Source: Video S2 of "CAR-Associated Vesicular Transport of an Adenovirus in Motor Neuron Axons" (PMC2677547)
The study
The authors examine how a canine adenovirus, CAV-2, which preferentially infects neurons, binds to, enters and moves within cultured primary motor neurons purified from embryonic rat spinal cord.

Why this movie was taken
To compare the virus with a fragment of tetanus toxin (TeNT HC), an already characterised marker of an axonal transport compartment. Living motor neurons, with no genetic alteration described, were incubated with both probes for 45 min at 37°C, washed and imaged by scanning confocal microscopy (63x oil objective). Red should be CAV-2 particles labelled with Cy3; green should be TeNT HC labelled with AlexaFluor488; overlap appears yellow or orange. Single merged panel, 150 frames. The methods give 0.2 frames/s for live imaging (about 5 s per frame), but no clock or scale bar is printed. In the related figure the cell body lies to the left, outside the enlarged region; it is not certain that this orientation applies to the whole movie.

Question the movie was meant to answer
How do the virus and the toxin fragment behave in axons over time, and how do their positions and movements relate to each other?

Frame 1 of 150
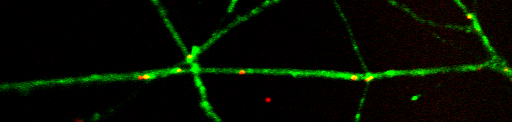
Motor neurons must carry material taken up at distant axon endings back to the cell body, and this experiment asks whether CAV-2 and the tetanus toxin fragment use the same carriers for that trip. In earlier work, TeNT HC binds polysialogangliosides and associated proteins on the neuronal surface. It is then endocytosed into Rab5- and then Rab7-positive carriers, which also hold neurotrophin receptors and which dynein pulls along microtubules toward the soma. CAV-2 attaches through CAR, an adhesion molecule on neurons.

After 45 minutes of uptake, TeNT HC outlines a long neurite and the thinner processes that cross or branch from it, with brighter patches at the junctions. The continuous outline probably combines toxin still on the membrane with toxin in endosomes too crowded to resolve. CAV-2 is much sparser: a handful of discrete puncta, nearly all on neurites, as expected for selective binding, plus one isolated on the substrate, which serves as a stationary reference. Most neurite puncta overlap TeNT HC, and some sit against especially bright toxin patches. Because toxin covers the neurite so fully, though, overlap alone cannot prove a shared compartment, or even that the virus is inside. Shared movement would be stronger evidence, and one frame cannot show it or its direction.

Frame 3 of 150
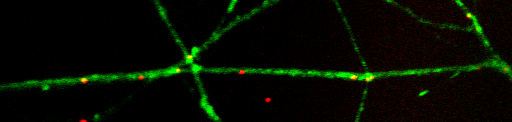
One CAV-2 punctum sets off on a fast directed run while its neighbours stay put, so individual carriers in the same stretch of neurite are engaging motors independently. It belongs to the touching pair beside the left junction. The toxin-overlapping member passes its partner and covers similar distances in two successive intervals, several neurite widths in about 10 s. Such persistence argues against diffusion and suggests a carrier pulled along microtubules, probably by dynein if the cell body lies in that direction.

The runner keeps its strong TeNT HC overlap throughout, which supports a shared carrier better than the static overlap did, although the toxin-rich background still hides its own vesicle. The partner, with weaker overlap, and most other neurite-associated particles barely move, like the substrate-bound reference. They may be paused, tethered or still outside. Toxin patches also redistribute in the descending branch without visible virus, consistent with many toxin carriers being virus-free.

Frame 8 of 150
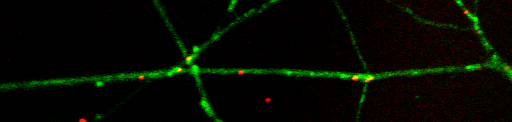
The virus-bearing carrier moves in bursts, probably because its motors repeatedly stall and re-engage. The runner rests for one interval, then takes a long step, a shorter one, and leaves the field in the same direction. This qualifies the steady persistence I described earlier. It keeps its TeNT HC overlap for as long as it can be followed, strengthening the case for a shared carrier. If the cell body lies that way, the run is retrograde and probably dynein-driven.

A virus-free, toxin-rich swelling on the neurite's flank travels the opposite way, passing the runner, then slowing. It might be an anterograde carrier, but TeNT HC carriers are mostly retrograde in other motor neuron work. Because it protrudes from the shaft, it could instead be labelled surface membrane or part of a fine neighbouring process.

The other neurite particles stay near their sites. The one between the junctions shifts slightly and returns while the substrate reference holds still, suggesting local tethering.

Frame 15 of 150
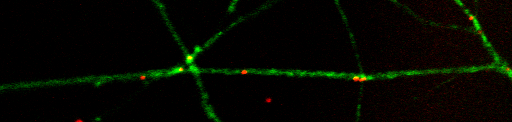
A virus particle on the upper right neurite reverses direction. It steps away from the right junction, waits one interval, jumps farther back toward the junction, and then nearly stops. Such back-and-forth steps suggest a carrier with opposing motors, perhaps dynein and kinesin, although a surface particle tethered to moving membrane could behave similarly. Its TeNT HC overlap is patchy, so a shared compartment is less clear here than for the earlier runner.

The pair at the middle crossing closes up differently. One particle creeps steadily toward its nearly stationary partner, about a neurite width over some 35 s, while the point where the thin process crosses slides the same way. This virus is therefore probably being carried passively with the process rather than hauled along microtubules.

Both toxin-overlapping particles at the left junction stay put, so overlap alone does not predict transport. The flank swelling, which had already travelled about nine neurite widths in the first 35 s, stops here and fades in place. A parked anterograde carrier and a membrane swelling that slid and then halted both remain possible.

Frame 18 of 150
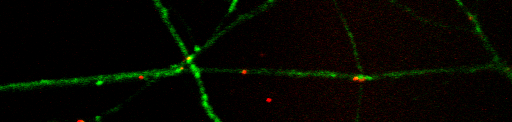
Viral transport pauses over these roughly 15 s. Particles on the neurites keep nearly the same positions, shifting less than a neurite width, against the fixed substrate reference. Long stops between rare fast runs suggest that most viruses are tethered, on the surface or in carriers not engaging motors, at least for now. The upper right virus that reversed earlier now holds its place, and the pair at the middle crossing remains together without either member departing.

Virus-free toxin patches still rearrange in the branch descending from the left junction, so some TeNT HC carriers may be moving while virus is parked, though crowding hides individual tracks.

TeNT HC and CAV-2 both dim toward the right while fine processes on the left become clearer, which probably reflects a focus shift rather than cargo leaving. The flank swelling also brightens again at the site where it stopped, so its earlier fading was probably focal too. It is still intact but parked, which suits a swelling or carrier that has lost its drive rather than one that emptied.

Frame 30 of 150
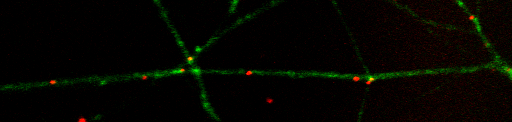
A virus carrier makes the longest run so far, ending the lull. It is first faintly visible between the right and middle junctions, then passes the middle cluster, the parked virus beyond it, the left junction and another parked virus. It covers over half the field in about 50 s, but unevenly: it halts for one interval just past the crossing, and its other steps range from about two to nearly nine neurite widths per 5 s. Such net one-way movement broken by pauses still fits microtubule transport in the first runner's direction, probably dynein-driven if the soma lies that way. The parked particles it passes barely move, so the track was open and their rest reflects their own tethering or motor state.

TeNT HC overlap is clear early and again beyond the left junction, but weak on the thin stretch between. A shared carrier remains plausible, though displacement during scanning could separate the signals.

At the middle crossing, the cluster parts as the thin process slides back with its virus, supporting passive carriage.

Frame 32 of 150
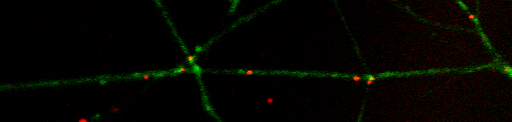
The long-distance virus carrier most likely finishes its crossing within one interval. It lies well along the left neurite at first, then is gone for two successive frames while the neurite there stays visible with TeNT HC. Leaving the field takes at least a tenth of the field's width in about 5 s, comparable to its earlier fast steps, so its motors were probably still engaged. Loss of focus is less likely.

Behind it, the parked viruses, with or without TeNT HC overlap, stay within a fraction of a neurite width of their sites. The passing carrier therefore did not recruit them, which again suggests each particle has its own tether or motor state.

On the upper right neurite, a faint CAV-2 signal shifts about a neurite width away from the right junction, then nearly stops. The toxin patch it adjoined appears to stay behind, so their contact was probably chance proximity, though this signal is barely above background.

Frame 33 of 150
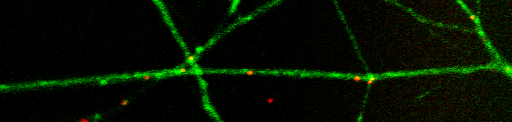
The viruses on the main neurites remain parked. At both the left junction and the middle crossing they keep their sites to within a fraction of a neurite width, as does the substrate reference, so this interval adds no transport there. They overlap TeNT HC more strongly only because the toxin signal rises about two and a half times on every process at once, after fading by more than half since the start. The cell-free background jumps with it, while CAV-2 keeps its brightness. That points to toxin detection being turned up rather than to new uptake or better focus. The degree of overlap therefore cannot be compared across this step, and the weak overlap noted during part of the long run, when the toxin signal was faintest, should be read with caution.

A virus on the faint fine process at lower left is the possible exception. A dim, blurred CAV-2 signal is replaced by a compact, toxin-overlapping punctum one to two neurite widths closer to the main neurite. This could be a carrier stepping along the process, but one step cannot establish directed transport.

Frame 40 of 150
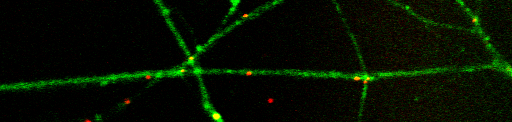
Two virus carriers travel with TeNT HC along different neurites. The lower-left virus's earlier step now proves to be the start of a directed run. It speeds up along the fine process, passes the left junction and enters the upper right branch, then slows nearly to rest, probably as its motors disengage. TeNT HC overlap is strongest as it nears the junction. A second virus appears where the first began, suggesting repeated use of this track.

A much larger body, intense for both probes, comes down the upper left process and through the left junction into the descending branch. It covers six or seven neurite widths per interval, about one and a half times the long runner's average pace. It may be a large endosome loaded with virus and toxin, although both signals saturate in it, so autofluorescence could mimic the overlap.

Neither carrier displaces the parked junction viruses. Because several neurites cross here, perhaps from different neurons, these differing directions need not mean anterograde transport.

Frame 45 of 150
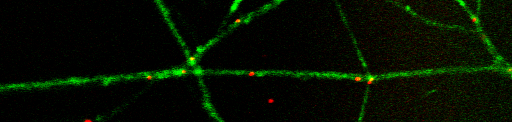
Two viruses now use the same route in succession, which suggests a polarised microtubule track that carriers enter independently. The second virus follows the fine lower-left process, passes the left junction and climbs the upper right branch. It covers about three, six and six neurite widths in successive intervals, then slows and nearly stops. Its TeNT HC overlap is modest on the fine process and stronger on the branch, consistent with a shared carrier.

The first virus was only paused there: it steps outward again and leaves the field before its follower arrives. The virus now on that branch is therefore a different particle, not the first one reversing. Both stop within about a neurite width of one place, so a local obstacle or change of track may slow carriers, though two cases could be coincidence.

The large double-labelled body leaves down the descending branch. At the middle crossing, one virus again shifts with the sliding thin process while its neighbour barely moves, supporting passive carriage.

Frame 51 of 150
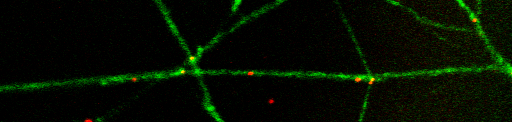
Carriers on one route again pause and restart. The second virus, nearly stopped on the upper right branch, moves outward about four or five neurite widths in one interval, still overlapping TeNT HC, and leaves the field by the next. Its predecessor also paused near here and resumed in the same direction, so a local obstacle or track change remains plausible, though this is still only two cases.

The virus parked just left of the left junction also begins to move. It creeps for about 25 s, then steps about one and a half neurite widths in the long runner's direction. It might be loosening from a tether or starting motor engagement; its weak TeNT HC overlap does not establish a shared carrier.

Farther along, a broad virus-free toxin patch drifts the same way, about three neurite widths in 30 s, perhaps as a slow group of carriers. The flank swelling beside it stays where its early run ended, so toxin-rich structures on this stretch move independently. The other neurite viruses barely move.

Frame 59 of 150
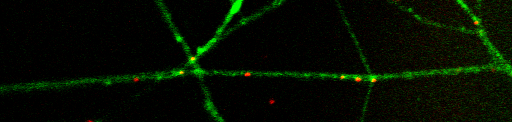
A virus carrier arrives from the right, passes the middle crossing and slows beyond it. A CAV-2 punctum overlapping TeNT HC appears about five neurite widths right of the crossing, lies just beside the crossing one interval later, and after another sits about four or five neurite widths farther on, past the parked neighbour. Two long steps in the long runner's direction fit motor-driven transport, and both crossing particles stay in place, so neither of them set off.

The virus left of the left junction does not continue its step and even shifts slightly back, so its earlier movement now looks more like loose tethering than the start of a run.

Above that junction, a toxin-rich, virus-free swelling extends into view, and the process linking it to the base of the upper right branch becomes distinct down to the toxin-rich knob beside the junction. The knob therefore probably belongs to this neighbouring process. The process probably shifted or came into focus, although toxin-rich material moving into it cannot be excluded, since the whole length brightens within a few frames. Both junction viruses stay parked nonetheless.

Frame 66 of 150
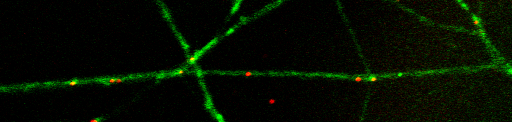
Two virus carriers travel the main neurite almost in tandem, yet each keeps its own pace, so motors seem to be regulated carrier by carrier. The leader creeps away from the middle crossing, then runs through the left junction. A follower appears right of the crossing, passes its parked pair and joins the leader within one interval. They separate, then meet again beyond the left junction as the leader slows. One next leaps about an eighth of the field in roughly 5 s while the other halts beside a parked virus; their identities are uncertain at each meeting. Both move in the long runner's direction, consistent with dynein if the soma lies there.

The leader's TeNT HC overlap is mostly strong and the follower's weaker, so shared carriage is less certain for the latter. The crossing pair stays parked while the follower passes it.

The virus left of the left junction steps about two neurite widths before either carrier reaches it, then rests. I dismissed its earlier step too readily; intermittent motor engagement is again plausible.

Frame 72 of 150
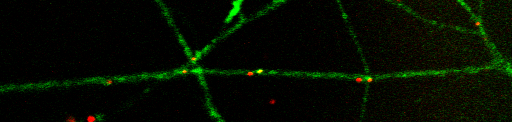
Viruses and virus-free toxin now use the same neurite in the same direction, suggesting a shared transport system whose carriers can hold toxin with or without detectable virus. A compact TeNT HC punctum without visible CAV-2 crosses from right of the middle crossing to the left junction in about 20 s, covering roughly a tenth of the field per interval before merging with the toxin-rich junction. This is the clearest virus-free toxin carrier so far. Behind it, a virus strongly overlapping TeNT HC follows less evenly: a long step past the crossing pair, a short one, then an intermediate one that brings it beside the next parked virus. Its overlap persists throughout, supporting co-transport, probably by dynein if the soma lies that way.

Ahead, the tandem pair restarts and leaves the field within two intervals, so the earlier halt was only a pause. The virus left of the junction stays behind, then shifts about one neurite width the same way, fitting intermittent motor engagement. Both junction viruses remain parked.

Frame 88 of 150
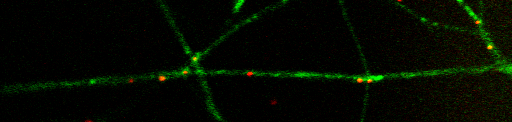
Virus carriers sharing one neurite differ in both speed and direction, suggesting that each controls its own motors. The toxin-overlapping virus beyond the crossing completes a fast run: it passes the left junction, covers about a tenth of the field or more in each of three successive intervals, and leaves, keeping strong TeNT HC overlap throughout. The virus left of the left junction instead reverses, stepping about three neurite widths back toward the junction, then slipping slightly outward. Opposing motors, or a slack tether, now fit it better than intermittent pulling in one direction.

A third virus follows the fine lower-left process, pausing and stepping about ten neurite widths in roughly 65 s, far slower than its predecessors, before joining the main neurite with clear TeNT HC overlap. The repeated route therefore does not fix carrier speed.

The virus between the junctions shifts about one width and returns, consistent with tethering. Virus-free toxin gathers beside the middle crossing. A strongly double-labelled punctum appears just above the right junction and takes a first step away from it, of a neurite width or slightly more.

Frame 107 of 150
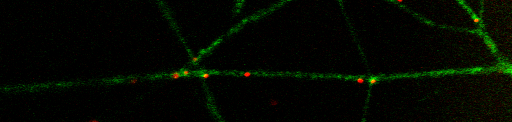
A virus carrier turns from one neurite into a side process, showing that transport can continue through a branch or contact point. The strongly double-labelled punctum above the right junction climbs away from it, enters the side process just short of a parked virus, and advances in uneven steps averaging four or five neurite widths per 15 s before leaving view. Virus and TeNT HC stay together throughout, supporting a shared carrier.

On the main neurite, another toxin-overlapping virus makes one of the steadiest fast runs so far. It is faint near the right junction, then visible in every interval as it passes the middle crossing, the parked virus beyond it and reaches the left junction. It covers about half the field in 20 s, ten percent or more of the field's width per interval, without dislodging the parked viruses. TeNT HC moves with it at every step, so the shared movement is unlikely to be chance overlap with the toxin-filled neurite.

The bright virus left of that junction, probably the slow arrival from the lower-left process, steps one to two widths toward the junction, then only creeps. Its motors may be engaging weakly, or a tether may hold it. The virus between the junctions stays parked.

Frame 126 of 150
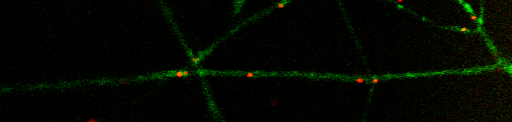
A virus on the upper right branch reverses, suggesting a carrier with opposing motors. A strongly double-labelled particle enters from the field edge, runs about six neurite widths toward the left junction in some 15 s, slows and stops, dimming in both probes as it does. After a pause it turns round and, in uneven steps over roughly 65 s, creeps back out almost to where it entered. TeNT HC overlap is strong on entry and mostly weak afterwards, so it is unclear whether the toxin stays with this virus.

The virus that reached the left junction continues its run with TeNT HC. It slows to roughly half its pace just beyond the junction, then speeds up again and leaves along the left neurite after about 30 s, in the same direction throughout. The parked junction viruses stay behind.

Late in the interval, a double-labelled virus appears beside the right junction and one interval later lies in the side process used by the previous turning carrier. It is therefore moving away from the junction and repeating that route. The bright virus left of the left junction barely advances, favouring a tether.

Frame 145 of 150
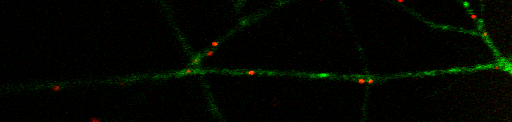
Viruses that had been parked or creeping resume transport, so a long stop need not mean a permanent tether; my tether reading of the bright virus left of the left junction now looks wrong. It rests for about 30 s, then disappears from its site as a strongly double-labelled punctum joins the parked junction virus, and then moves on to the upper right branch, leaving the dimmer parked virus behind. The virus that had crept outward there stalls, then apparently returns most of the way to the junction within about 20 s, suggesting opposing motors. The two end up side by side.

The returning virus is probably not alone. A second, toxin-rich one seems to join it at the start, and the signal stays stretched on the way in. One punctum then stops short of the junction as another appears just beyond it and runs out along the left neurite, dim and with little toxin overlap.

The double-labelled virus on the right side process moves away from the neurite and leaves view, with TeNT HC overlap throughout. A virus-free toxin patch later enters the same process, confirming repeated use of that route. Nearby, a faint virus climbs to the branch point; a faint one soon seen nearer the junction may be the same one returning or another. At the middle crossing, one virus again slides with the thin process.

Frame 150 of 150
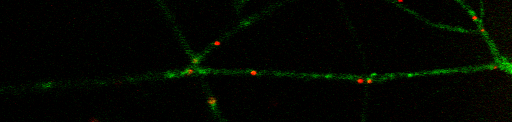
Toxin carriers keep running past parked viruses, showing directly that overlap in one frame need not mean a shared compartment. A compact TeNT HC patch from left of the middle crossing reaches the parked virus between the junctions within one interval, giving it brief strong overlap. The patch then apparently moves through the left junction and well along the left neurite by the end, while the virus stays in place. Far ahead, the virus with little toxin overlap leaves in the same direction.

A large, strongly double-labelled body descends the upper left process, slows through the left junction and enters the descending branch, as an earlier one did. Probably this is another endosome holding both probes; a repeat on that route supports transport, though autofluorescence remains possible.

The dimmer virus on the upper right branch rests, then disappears as a punctum joins the parked junction virus, so its return probably continued; one step later they are no longer separable. Other viruses barely move.

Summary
Motor neurons move endocytosed cargo along microtubules in membrane carriers; here CAV-2 and TeNT HC appear to share some of them. Times assume 5 s per frame. TeNT HC labels nearly all neurites from the start, while CAV-2 is present as sparse puncta, most of them parked. One virus runs out of view within about 35 s. After a lull, another crosses more than half the field by about 2.5 min, in uneven steps, passing parked particles without dislodging them. Between about 2.7 and 3.8 min, two viruses use the fine lower-left process and upper right branch in succession, each pausing and restarting. A tandem pair (about 4.7–5.5 min), a virus-free toxin carrier (about 5.5 min) and two more double-labelled viruses (about 5.7–6.2 and 8.5–9.3 min) follow the main neurite in the first runner's direction. Two double-labelled carriers turn into a side process (about 7.2–8.3 and 10.3–10.8 min), one virus on the upper right branch reverses (about 9–10.5 min), and some parked or creeping viruses move again (about 11–12 min). TeNT HC fades, jumps abruptly at about 2.7 min when its detection was probably turned up, then fades again, so its brightness does not report uptake. Dynein is the probable motor for the main-neurite runs, if the soma lies that way.

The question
The movie answers it partly. Several viruses move with TeNT HC through successive steps (frames 1–6, 33–46, 69–75, 87–100 and 103–113), good evidence that the two probes can share carriers. In one run (69–75) the virus sits on the brightest toxin of its neurite stretch in every interval, and it stays on brighter-than-typical toxin in another (103–113). Parked viruses between the junctions and left of the left junction overlap toxin about as much as, or less than, random points on the neurite. Toxin also moves without visible virus (66–70, 145–150), and some moving viruses show little overlap, so sharing is not shown for every particle. All seven virus runs followed along the main neurite go the same way, with pauses, but the soma is not visible, so retrograde transport is likely rather than proven. Other work places CAV-2 and tetanus toxin in pH-neutral axonal endosomes (PMC6449469) and TeNT HC in retrograde carriers with p75NTR (PMC3531519). Vesicle identity, internalisation and motors are not shown here, and without a scale bar speeds are only relative.

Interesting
1. Some viruses step back and forth, on the upper right neurite (frames 8–15), on the upper right branch (110–126, 126–145) and left of the left junction (72–88). Carriers may hold opposing motors, though slack tethers could mimic the shorter steps. Confidence is fairly high for the branch reversal at 110–126, visible in every frame, and moderate for the rest. Faster tracking with dynein or kinesin inhibition, and microtubule polarity read from EB3 comets, would test it.

2. Parked viruses behave differently: some stay throughout, one creeps for minutes and then runs (107–145), and one slides with a thin crossing process (8–15, 40–45). They may mix surface-bound, anchored and motor-paused particles. Confidence is high that behaviour differs, low on causes. An acid wash or antibody against external capsid, with Rab5 and Rab7 markers, would separate them.

3. Large, strongly double-labelled bodies twice take the same descending route (38–40, 147–150). They could be multivesicular endosomes or autofluorescent lysosomes. Confidence is low; single-probe and unlabelled controls plus correlative electron microscopy would decide.

